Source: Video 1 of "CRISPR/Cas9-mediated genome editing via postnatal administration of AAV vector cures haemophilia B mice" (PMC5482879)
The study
The authors use AAV8 vectors to deliver SaCas9 and guide RNA to the liver of mice, and test what editing clotting-related genes does to blood coagulation. One part targets the antithrombin gene, Serpinc1, in haemophilia B mice, which lack coagulation factor IX.

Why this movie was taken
It is the wild-type (C57BL/6) member of a set of three; the others show an untreated haemophilia B mouse and one given the antithrombin-targeting vector. A testicular vein (at least 80 µm in diameter) of a living, anaesthetised mouse is imaged by resonance-scanning confocal microscopy at ×400 after local disruption of the endothelium by laser irradiation (700 nm). Injected labels: Alexa 488-conjugated fibrinogen (green, reports fibrin), Rhodamine B-dextran (red, injected fluorescent dextran) and Hoechst 33342 (blue, DNA stain, nuclei). Single panel; scale bar 20 µm. Frame interval and total duration are not stated, and no clock is printed.

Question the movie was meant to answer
Does the fibrin signal change at and around the laser-injured vessel wall in a wild-type mouse, and if so where and how over time?

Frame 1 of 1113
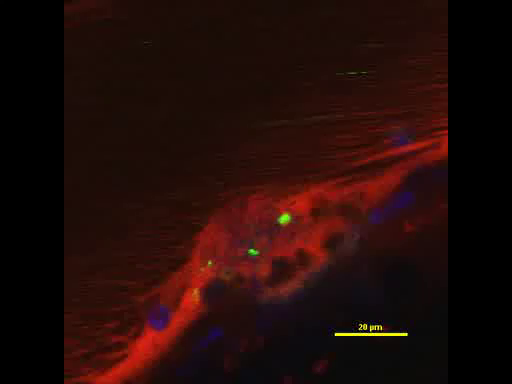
This is a living testicular vein, with blood flowing through the lumen on one side of an oblique wall and tissue nuclei on the other. Rhodamine B-dextran probably marks plasma: it is brightest beside the wall, where red cells are scarce, and streaked in the lumen, where unlabelled blood cells sweep past during scanning.

Intact endothelium normally keeps blood fluid by restraining platelets and thrombin. Laser disruption removes that protection. From other work, exposed tissue factor starts thrombin generation, factors IXa and VIIIa amplify it on activated platelet membranes, and thrombin cleaves fibrinogen into polymerising fibrin. This wild-type mouse has factor IX, so the movie tests the intact pathway; antithrombin normally limits it.

The wall already looks disturbed. A mound roughly 40 µm long bulges into the lumen, with dextran permeating it and dark pockets toward the tissue side. It is probably a loose platelet-rich aggregate over damaged endothelium, though swollen wall could contribute, and the pockets may be cells or injury cavities. Fibrin(ogen) signal is confined to a few compact spots, the largest about 3–4 µm, with a faint patch along the adjacent wall. These could be early fibrin or fibrinogen-bearing platelets or particles; similar material streaks past in the flow. No continuous fibrin mesh is visible yet.

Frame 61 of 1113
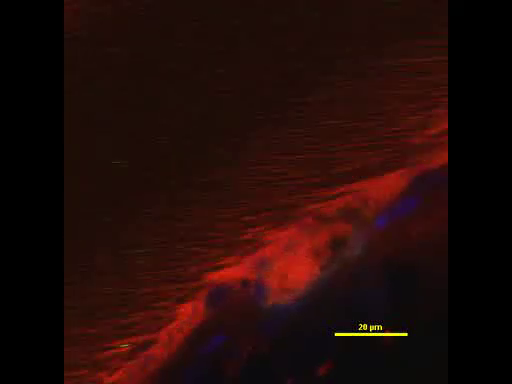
The injured wall fails to hold its first luminal deposit. Within the first ten frames the lumen-side part of the mound slides downstream along the wall and is gone, while the tissue nuclei stay in place. Its fibrin(ogen) spots move with it, slowly at first (about 4 µm by frame 5) and then faster (about 16 µm by frame 9), dimming as they go. A loose platelet-rich aggregate probably embolised under shear: its weak bonds gave way progressively. This corrects the first reading: those spots were not anchored fibrin, and the lumen-side mound was not swollen wall.

Several nucleated cells, probably leukocytes, leave downstream along the wall in the first 13 frames, covering roughly 3–7 µm per frame. That is slow enough to suggest rolling or loose tethering rather than free flow.

More slowly, dextran-bearing plasma fills the dark pockets in the remaining outpouching, the deepest first, while one toward the other end stays dark. Trapped red cells may be washing out, or damaged cells may be admitting dextran.

Fibrin(ogen) now appears only as flecks in the stream. Any thrombin made here has not yet built detectable fibrin on the wall, perhaps because flow dilutes it and antithrombin inhibits it.

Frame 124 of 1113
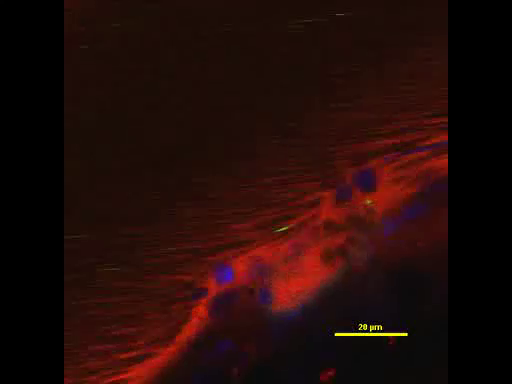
The injured vein is now recruiting leukocytes. Round nucleated cells about 6–7 µm across, absent along the luminal face in the first part of the interval, repeatedly occupy it in the second, at different places each time. That suggests rolling or brief tethering, though individual cells cannot be followed. In other venules, activated endothelium displays P-selectin, which slows leukocytes this way (PMC4396399); adherent platelets, or surgical handling of the tissue, could also contribute.

A bright fibrin(ogen) particle 3–4 µm wide pauses beyond the downstream end of the outpouching only at frames 91–93, then leaves. A smaller speck at the opposite end holds its place to within 1–2 µm through the second half. It is the first persistent attachment seen here, perhaps a fibrinogen-bearing platelet or a fibrin nucleus, but it does not grow into a mesh.

A dark pocket reappears deep in the outpouching and clears again, so the earlier clearing more likely reflected blood cells moving through an open recess than damaged cells admitting dextran.

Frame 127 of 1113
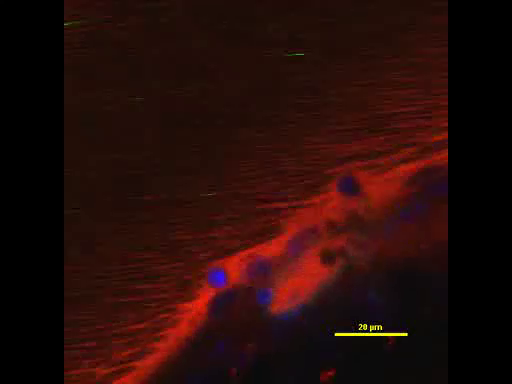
Leukocytes now move along the injured wall slowly enough for one to be followed. The brightest nucleus on the luminal face shifts about 2 µm along the wall over three frames, while the small nucleus at the edge of the outpouching stays put, so tissue drift does not explain it. Free-flowing particles smear into streaks within a single scan, so this cell is probably held back by short-lived adhesive bonds, as in selectin-mediated rolling. At the other end of the outpouching two nucleated cells become one. If the remaining cell is the rearmost of the pair, it moved about 4–5 µm in the same direction and its neighbour left, but their identities are uncertain.

The small attached fibrin(ogen) speck is no longer visible, but this does not show that it detached: the focal plane shifts in these frames, sharpening nuclei and bringing a deeper layer of the wall into view. Fibrin(ogen) otherwise appears only as passing streaks, so there is still no detectable fibrin build-up on the wall.

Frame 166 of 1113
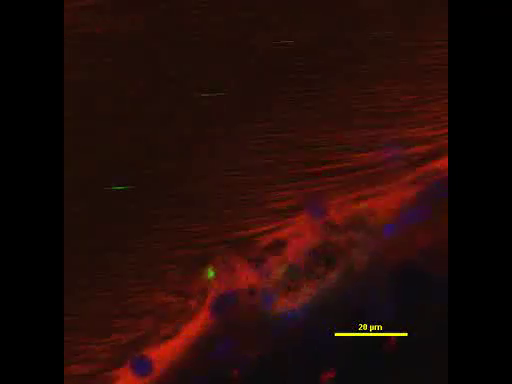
The injured wall is building a new cellular deposit, probably rich in platelets. Between about frames 137 and 163 the focal plane sits at a slightly different depth, where two nuclei lie between the outpouching and the lumen. Within that depth, the outpouching still fills with dark bodies a few micrometres across that exclude dextran, and from mid-interval a grainy, dextran-dimmed layer of similar small units extends over its luminal face. Platelets and trapped red cells would both look like this, but platelets are unlabelled, so the identification is a guess. The accumulation builds over many frames, so the recess now retains cells, at least for a time.

Leukocyte rolling is now clearer. The bright nucleus travels about 26 µm along the wall between frames 127 and 141, nearly 2 µm per frame on average, and others follow.

Fibrin(ogen) stays at background inside the recess through frame 163, so cells gather there before any detectable fibrin does. The attached speck at the upstream end is visible again at frames 131–135, so it had not detached. At the end, a 3 µm fibrin(ogen) particle sits sharply at the deposit's downstream tip, probably slowed or tethered there, but it is not yet persistent.

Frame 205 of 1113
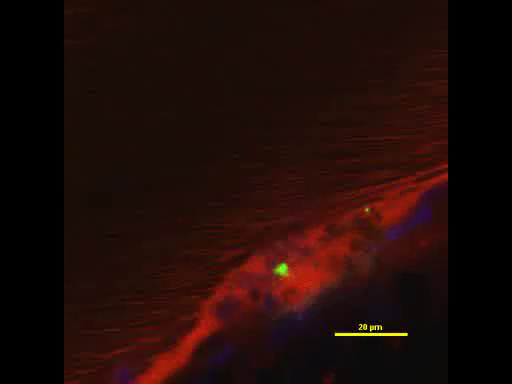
The injured wall has now retained fibrin(ogen). A compact body about 4 µm across is first seen near the mouth of the outpouching at frames 167–169, as the view returns to its earlier depth; it was absent there at frames 131–135, so it arrived in between. It remains through the interval, shifting only about 1 µm at the end, much as the neighbouring wall nuclei do, so it is probably anchored for now. It is seen almost full-sized and does not enlarge or spread strands, which favours capture of a preformed clump, perhaps fibrin on platelets, over fibrin growing in place; rapid local formation remains possible. The smaller speck near the upstream end holds its place to within about 1 µm and is probably the one already attached there. The particle at the downstream tip is gone.

Most of the large dark bodies in the recess clear as dextran returns, so I overstated their retention; they were probably mostly trapped red cells. The grainy luminal layer persists, consistent with platelets.

One leukocyte, if the same cell throughout, moves from about 0.9 to nearly 3 µm per frame as it rolls downstream off the deposit, suggesting stronger tethering or gentler shear there.

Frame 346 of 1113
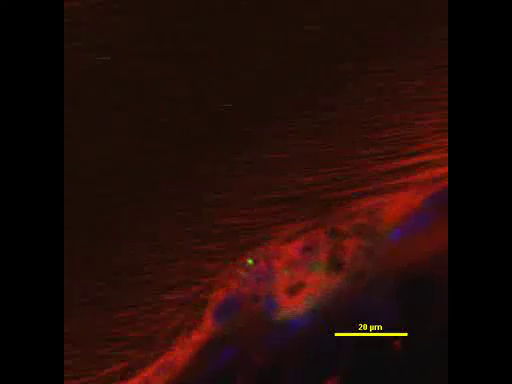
The injured wall again fails to keep its largest fibrin(ogen) body, so my "probably anchored" was too strong. That body blurs and dims from about frame 217 and is absent by 239 while wall nuclei remain, suggesting it detached or shifted out of focus; fibrinolysis is possible but has no direct support. The upstream speck is the more durable attachment: it keeps its place to within about 1 µm until frame 301, then disappears.

Two small fibrin(ogen) bodies of about 2 µm then creep along the luminal face in succession. The first, present by frame 267, moves about 6–7 µm downstream by frame 299 and fades by about 331. The second arrives at frame 307 behind it and moves about 12 µm by frame 346. Both advance only 0.2–0.3 µm per frame, far slower than leukocyte rolling, so they could be dragged on stretching tethers or carried with a deforming aggregate.

A faint fibrin(ogen) patch holds one position inside the outpouching from about frame 317. Slower flow there could favour local fibrin, but the signal is too weak to prove it.

Faint Hoechst signal within the grainy layer suggests that leukocytes, not only platelets, contribute to it.

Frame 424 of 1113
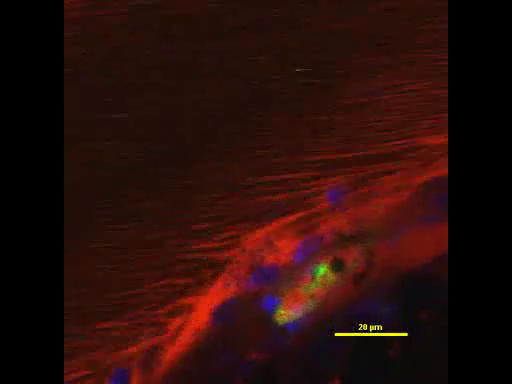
Fibrin is now forming inside the sheltered recess of the injured wall. The faint patch there keeps its place, and fibrin(ogen)-positive area in the recess grows from about 8 µm² near frame 350 to about 60 by 390 and 95 by 424, ending as a grainy band roughly 20 µm long that includes the tissue-side edge. The step near frame 385 coincides with a focus shift that sharpens nuclei, so it is exaggerated; but the rise after frame 405 occurs at steady focus, and frames 139–163, at much the same depth, showed no fibrin(ogen) there. This fixed growth differs from the abrupt arrival of earlier clumps, though trapped fibrinogen could contribute.

Two nuclei lie between recess and lumen from frame 385, where similar nuclei lay when this depth was last in view, so they probably belong to wall cells rather than newly arrested leukocytes. A dextran-poor strip separates the two compartments at the end. Such a barrier would slow washout, letting thrombin build up near exposed tissue. In other laser-injured mouse vessels, fibrin also forms in the vessel wall independently of platelets (PMC10231982).

The luminal face still retains little. Its fibrin(ogen) body creeps about 13 µm further downstream, then smears into a streak at frame 399 and is gone, probably torn free. One rolling leukocyte carries two fibrin(ogen) spots, perhaps bound through integrin Mac-1 or attached platelets, so some passing particles may be cell-borne.

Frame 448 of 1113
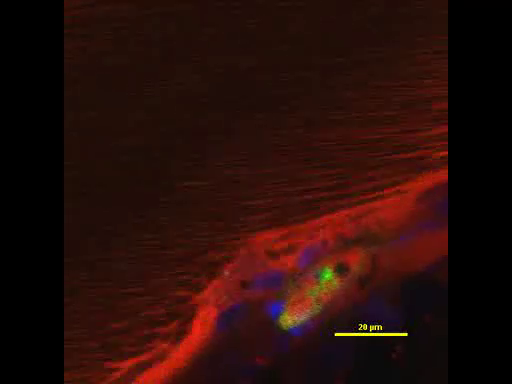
Fibrin(ogen) in the recess is now firmly held. The deposit keeps its pattern for 24 frames, and when the tissue shifts about 1.5 µm near the end it moves with the neighbouring nuclei. That behaviour fits fibrin attached to tissue or trapped cells better than fibrinogen in moving plasma. It also gains modestly: total signal rises by roughly an eighth and its brighter area from about 37 to 48 µm² at nearly constant focus, while its outline hardly spreads, so fibrin is probably still being added inside the existing deposit. By frame 448 the signal partly rims a dextran-rich core, suggesting that fibrin lies mainly along the edges of this pocket.

The two nucleated cells separating it from the lumen also stay put and have elongated nuclei, which further supports wall cells over arrested leukocytes.

On the luminal face, the grainy, probably platelet-rich layer persists and catches tiny fibrin(ogen) specks from frame 432. One is lost after frame 440; another creeps about 5 µm downstream and dims, so flow still prevents stable build-up. Leukocytes pass the downstream wall between frames 436 and 444, probably rolling, without stopping.

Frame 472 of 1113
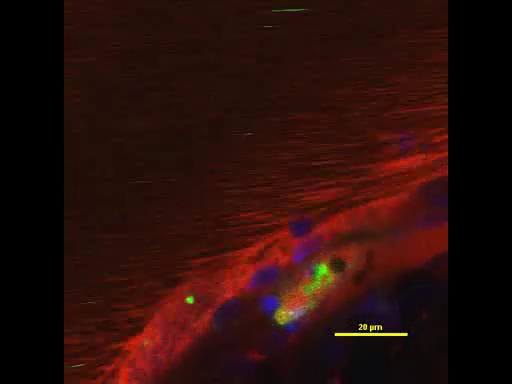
Fibrin in the sheltered recess now seems to be consolidating. The fibrin(ogen) signal beside a dark round body about 4 µm across, probably a trapped red cell, strengthens from about frame 460, and by frame 472 a compact spot has become a patch roughly 8 µm long. The dark body keeps its place beside it, so contents here are barely washed out, which would let thrombin persist. Growth is inward, within the existing deposit; a slight focus change may add to it.

The exposed luminal layer does the opposite. Its grainy mound sits over the two wall cells until about frame 464, then stretches, and by frame 472 similar material lies some 15–20 µm downstream. Flow has probably sheared a weakly bonded platelet-rich aggregate along the wall, though replacement is possible. A 2–3 µm fibrin(ogen) body appears on it only at frame 472.

One leukocyte rolls about 40 µm downstream from frame 456 at a fairly steady 2.6 µm per frame. Its apparent pauses and jumps recur every six frames and are shared by another cell and by the drifting tissue, so they reflect uneven frame timing rather than adhesive bonds forming and breaking.

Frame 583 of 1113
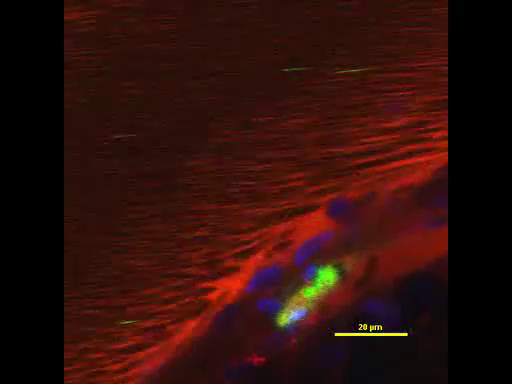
Fibrin is now building steadily in the sheltered recess. The fibrin(ogen) signal strengthens in sample after sample, its brighter area rising from about 72 to 120 µm², and the bright patch lengthens from about 8 to 12 µm. It spreads inward over the dextran-rich core and partly across the dark, probable red cell, while the whole deposit stays about 20–25 µm long. This in-place filling fits thrombin retained in nearly still plasma, and factor IX-dependent amplification could sustain it, although this movie cannot test that. The focal plane drifts slowly through the interval, most after about frame 525, so it may contribute to the later part; the rise before then occurs with the nuclei little changed and is probably real growth.

The exposed wall remains almost fibrin-free. The displaced platelet-like mound and its fibrin(ogen) body are gone by frame 477, probably embolised, and streaming plasma again skirts the wall cells. A fibrin(ogen) clump about 4 µm across travels along the wall from the injury at frame 551 to the downstream wall at 565, about 40 µm at nearly 3 µm per frame, and leaves. It moves at leukocyte rolling speed, so it was repeatedly slowed by the wall but not captured. Leukocytes keep appearing along the wall, some carrying fibrin(ogen), and none clearly arrests.

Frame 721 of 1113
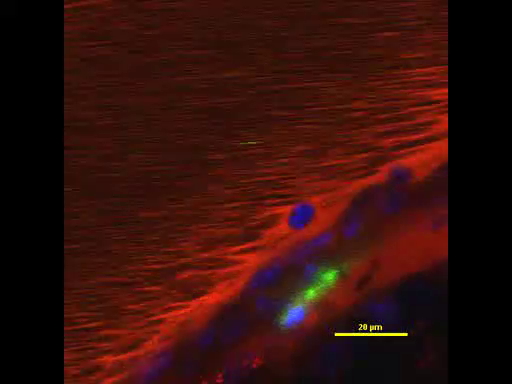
Fibrin in the recess has passed from rapid growth to slow filling. The deposit stays about 20 µm long, and its fibrin(ogen) signal rises and falls with the sharpness of the wall nuclei, so focus explains much of the fluctuation. At frames 606 and 698, where those nuclei look alike, the bright patch is somewhat broader at the later time, suggesting modest thickening. The dimming at frame 721 coincides with blurred wall nuclei and others coming into view, so it is not evidence of fibrinolysis. Slower growth could reflect antithrombin restraining thrombin, or local fibrinogen depletion, but neither is measured here. A bright nucleus overlaps one end of the deposit, perhaps a damaged wall cell or trapped leukocyte.

The exposed wall retains no visible fibrin. Leukocytes arrive in bursts: about five line the wall at frame 629, one carrying a fibrin(ogen) speck, and three lie downstream at 652, but none at 675. Transient rolling remains likelier than firm arrest.

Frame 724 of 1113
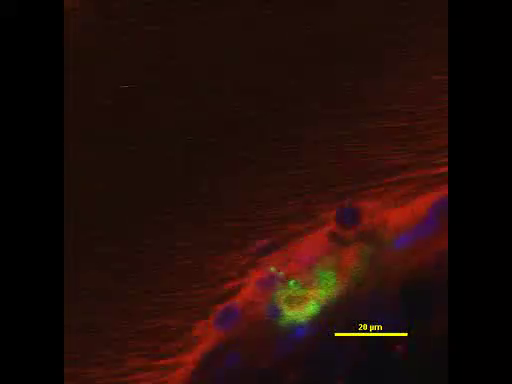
The view now shows fibrin arranged around the injury pocket, but this is not growth over three frames. The wall nuclei, vessel outline and lumen dextran brightness all change together by frame 723, so the focal plane jumps, perhaps with a gap in time. The arrangement of nuclei matches the earlier part of the recording, near frames 205–346, so this is the same recess at its original depth. That gives a fairer comparison than frame 721: near frame 346 this depth held dextran-bearing plasma with only a faint fibrin(ogen) patch, and it now holds a deposit of roughly 200 µm². Fibrin has therefore built up here too while another depth was being watched.

The fibrin(ogen) forms a rim roughly 13 µm across around a core where it mixes with dextran, plus an arm extending along the wall. It is strongest toward the tissue. Thrombin made on exposed tissue factor could produce this pattern, though compressed platelets or damaged cells could also shape it. Dextran-bearing plasma lies directly on its luminal side, where tiny specks hold their place with the wall between frames 723 and 724, probably captured fibrin(ogen).

One leukocyte moves about 2 µm along the wall relative to the deposit in one frame, consistent with rolling. Dark bodies beneath it may be red cells or platelets.

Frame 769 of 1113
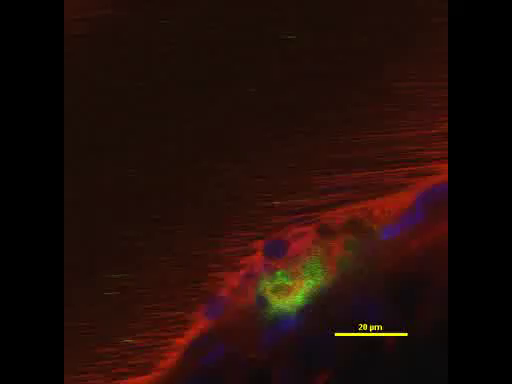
Fibrin at this pocket is stable and tissue-bound, with no clear growth. The rim, its dextran-containing core and the upstream arm keep their pattern throughout, and when the tissue shifts about 4–5 µm late in the interval, they move with the wall nuclei. Small brightness changes accompany changes in nuclear sharpness, so they say little about fibrin gain or lysis. Growth may be limited by flow dilution, antithrombin or slowed fibrinogen supply, none measured here.

Attachment weakens toward the stream. A knob on the rim persists, but the outer specks fade by frame 739 and are gone by 747, so their capture was probably temporary. Two dark bodies over the arm remain with the wall, suggesting trapped red cells or packed platelets rather than passing cells.

Leukocytes still travel downstream without visibly arresting. If positions at frames 724 and 731 are one cell, it moved nearly 3 µm per frame, compatible with rolling; another lies over the deposit at 769.

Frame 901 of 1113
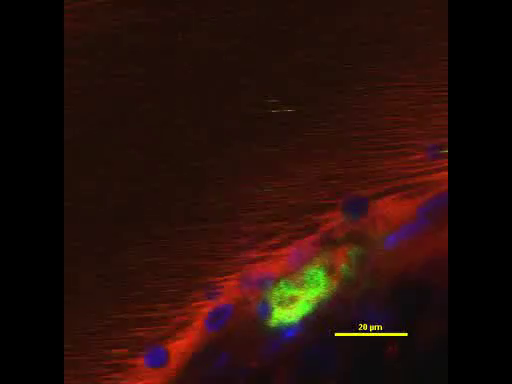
Fibrin at the injury pocket stays tissue-bound and gains signal, but real growth is uncertain. The deposit brightens briefly near frame 810, falls back, and brightens again after frame 857, most on its tissue side and upstream lobe. Neighbouring nuclei sharpen in step, so improved focus probably explains much of the rise. Continued polymerisation in sheltered plasma could add to it, yet the rim, core and overall extent change little. When the tissue shifts about 2 µm near the end, deposit and nuclei move together.

The dark bodies over the arm remain, fitting trapped cells or packed platelets. Faint Hoechst signal persists over the deposit's luminal face through the later samples, so wall cells or lingering leukocytes may help separate it from the stream.

Flow still prevents fibrin build-up on that face, although small bodies keep arriving. One speck creeps about 2 µm between frames 831 and 843; a larger body reaches the wall beside a leukocyte near frame 840 and is swept past by 847; a further speck creeps about 8 µm downstream between 851 and 873, and another about 4 µm between 879 and 889. All are gone by 891. Their slow advance suggests temporary tethering. Several leukocytes again line the wall at 901, but single sightings cannot distinguish rolling from arrest.

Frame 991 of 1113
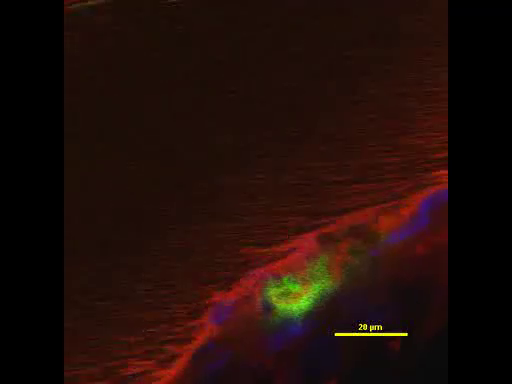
The fibrin at the injury pocket stays anchored, and a change of depth reveals how much has built up. At frame 946 the deposit looks brightest and almost solid, and after about frame 956 it is abruptly a dimmer rim around its dextran-containing core. Nuclei beside it sharpen and blur in step, while an elongated upstream wall nucleus does the reverse, so the focal plane moved and the dimming is not evidence of fibrinolysis. Near frame 946 the same nuclei are in view as at frame 424, when fibrin(ogen) was a thin band; its brighter area is now about 215 rather than 37 µm². At closely similar depth, then, fibrin has grown several-fold between the two times.

Two nuclei on the deposit's luminal face keep their places from frame 901 to 946, when they are sharpest. They match the two wall-cell nuclei seen between recess and lumen at frame 424, so they are unlikely to be passing leukocytes and could shelter the fibrin from flow.

The exposed face still does not accumulate fibrin: a body of 2–3 µm moves along it at frames 975–979, nearly 2 µm per frame, and is gone by 981. The prominent leukocytes along the wall at 901 have left their positions by 916, favouring rolling over firm arrest.

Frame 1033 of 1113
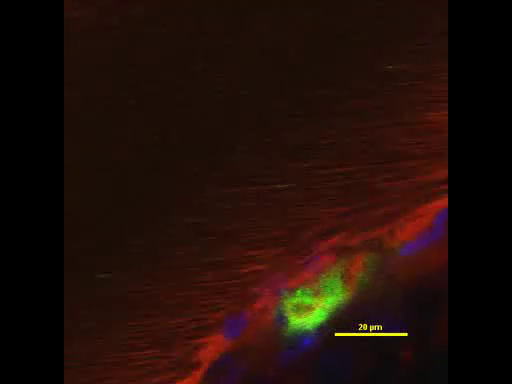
The fibrin at the injury pocket stays anchored and gains signal, but probably not through new growth. When the tissue shifts about 5 µm, the deposit moves with the wall nuclei on both sides. The fibrin(ogen) signal rises mainly after frame 1012, most on the tissue side, just as the nucleus beneath it sharpens, while the rim, core and extent barely change. That supports a change of focus into denser fibrin, though some thickening is possible. It also strengthens the earlier view that the dimming by frame 991 was not lysis.

Dark bodies over the arm become less distinct by the end, so some trapped cells may have left or moved out of focus.

Leukocytes pass between frames 1005 and 1019, and none remains prominent on the luminal face by 1026. If the clearest sightings are one cell, it covered about 4 µm per frame downstream, consistent with fast rolling or intermittent tethering. Fibrin(ogen) on the stream side appears only as passing streaks, so flow still leaves the exposed face without visible build-up.

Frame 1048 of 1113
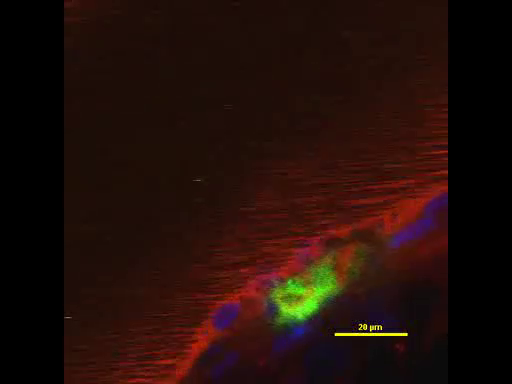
The fibrin at the injury pocket remains anchored and neither grows nor breaks down visibly. As the tissue shifts about 3–4 µm, mainly after frame 1043, the rim, its dextran-containing core and the upstream arm move with the nuclei on both sides. Fibrin(ogen) signal stays similar even as some wall nuclei sharpen, consistent with fibrin formation and removal both being slow here, though small changes could be missed.

The dark bodies over the arm are distinct again by frame 1045. Their earlier fading was therefore more likely a focus change than loss of trapped cells. Faint Hoechst signal on the deposit's luminal face comes and goes but ends in much the same places relative to the fibrin, which favours wall cells or tethered leukocytes.

A long, bright fibrin(ogen) streak passes near the upstream wall at frame 1035 and is gone by 1038. It is probably a fast-moving clump smeared during scanning, perhaps an embolus from upstream, since the deposit shows no matching loss. The exposed face still captures no visible fibrin.

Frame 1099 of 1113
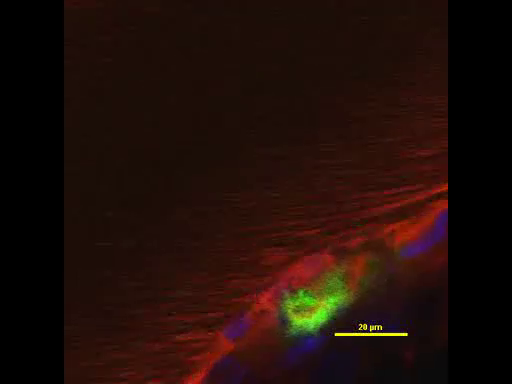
The fibrin at the injury pocket stays anchored, with no clear growth or breakdown. When the tissue shifts about 4 µm, mostly after frame 1082, the rim, its dextran-containing core and the wall nuclei move together. Fibrin(ogen) signal dips around frame 1065 and recovers by 1099 without a change in outline, and nearby nuclei also vary in sharpness, so focus explains this better than lysis and renewed polymerisation.

The deposit's luminal cover becomes more distinct. From about frame 1073, a dextran-rich layer with diffuse Hoechst signal lies between fibrin and stream, and it keeps its place on the deposit through 1099. Because it does not wash away, it is probably wall cells or tethered leukocytes with plasma held among them; dextran entering damaged cells is also possible. Such a cover could shield the fibrin from shear and limit fresh fibrinogen supply.

Fibrin(ogen) streaks pass close to the wall at frames 1057 and 1091 without being captured. No rolling leukocyte can be followed in this interval.

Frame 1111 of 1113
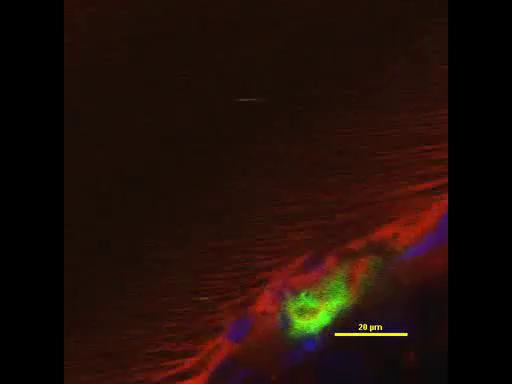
The fibrin at the injury pocket ends this stretch as it began: attached to the wall, with its rim, dextran-containing core and upstream arm intact. A compact spot of about 3 µm on its tissue side stands out from about frame 1105, as the nucleus beneath it sharpens, so a small focus shift explains it better than new polymerisation.

The luminal cover probably contains a resident or tethered cell. A Hoechst-positive nucleus appears at nearly the same place over the deposit at frames 1103 and 1111, with dextran-rich material there in between. Small movements in depth could bring one cell in and out of view, although two passing leukocytes remain possible.

Fibrin(ogen) flecks streak through the lumen, and one passes near the wall at frame 1101, but none is captured. This wild-type vein therefore retains fibrin in the injured wall while its flowing face stays clear. That fits sheltered thrombin activity, but factor IX dependence needs the companion mice.

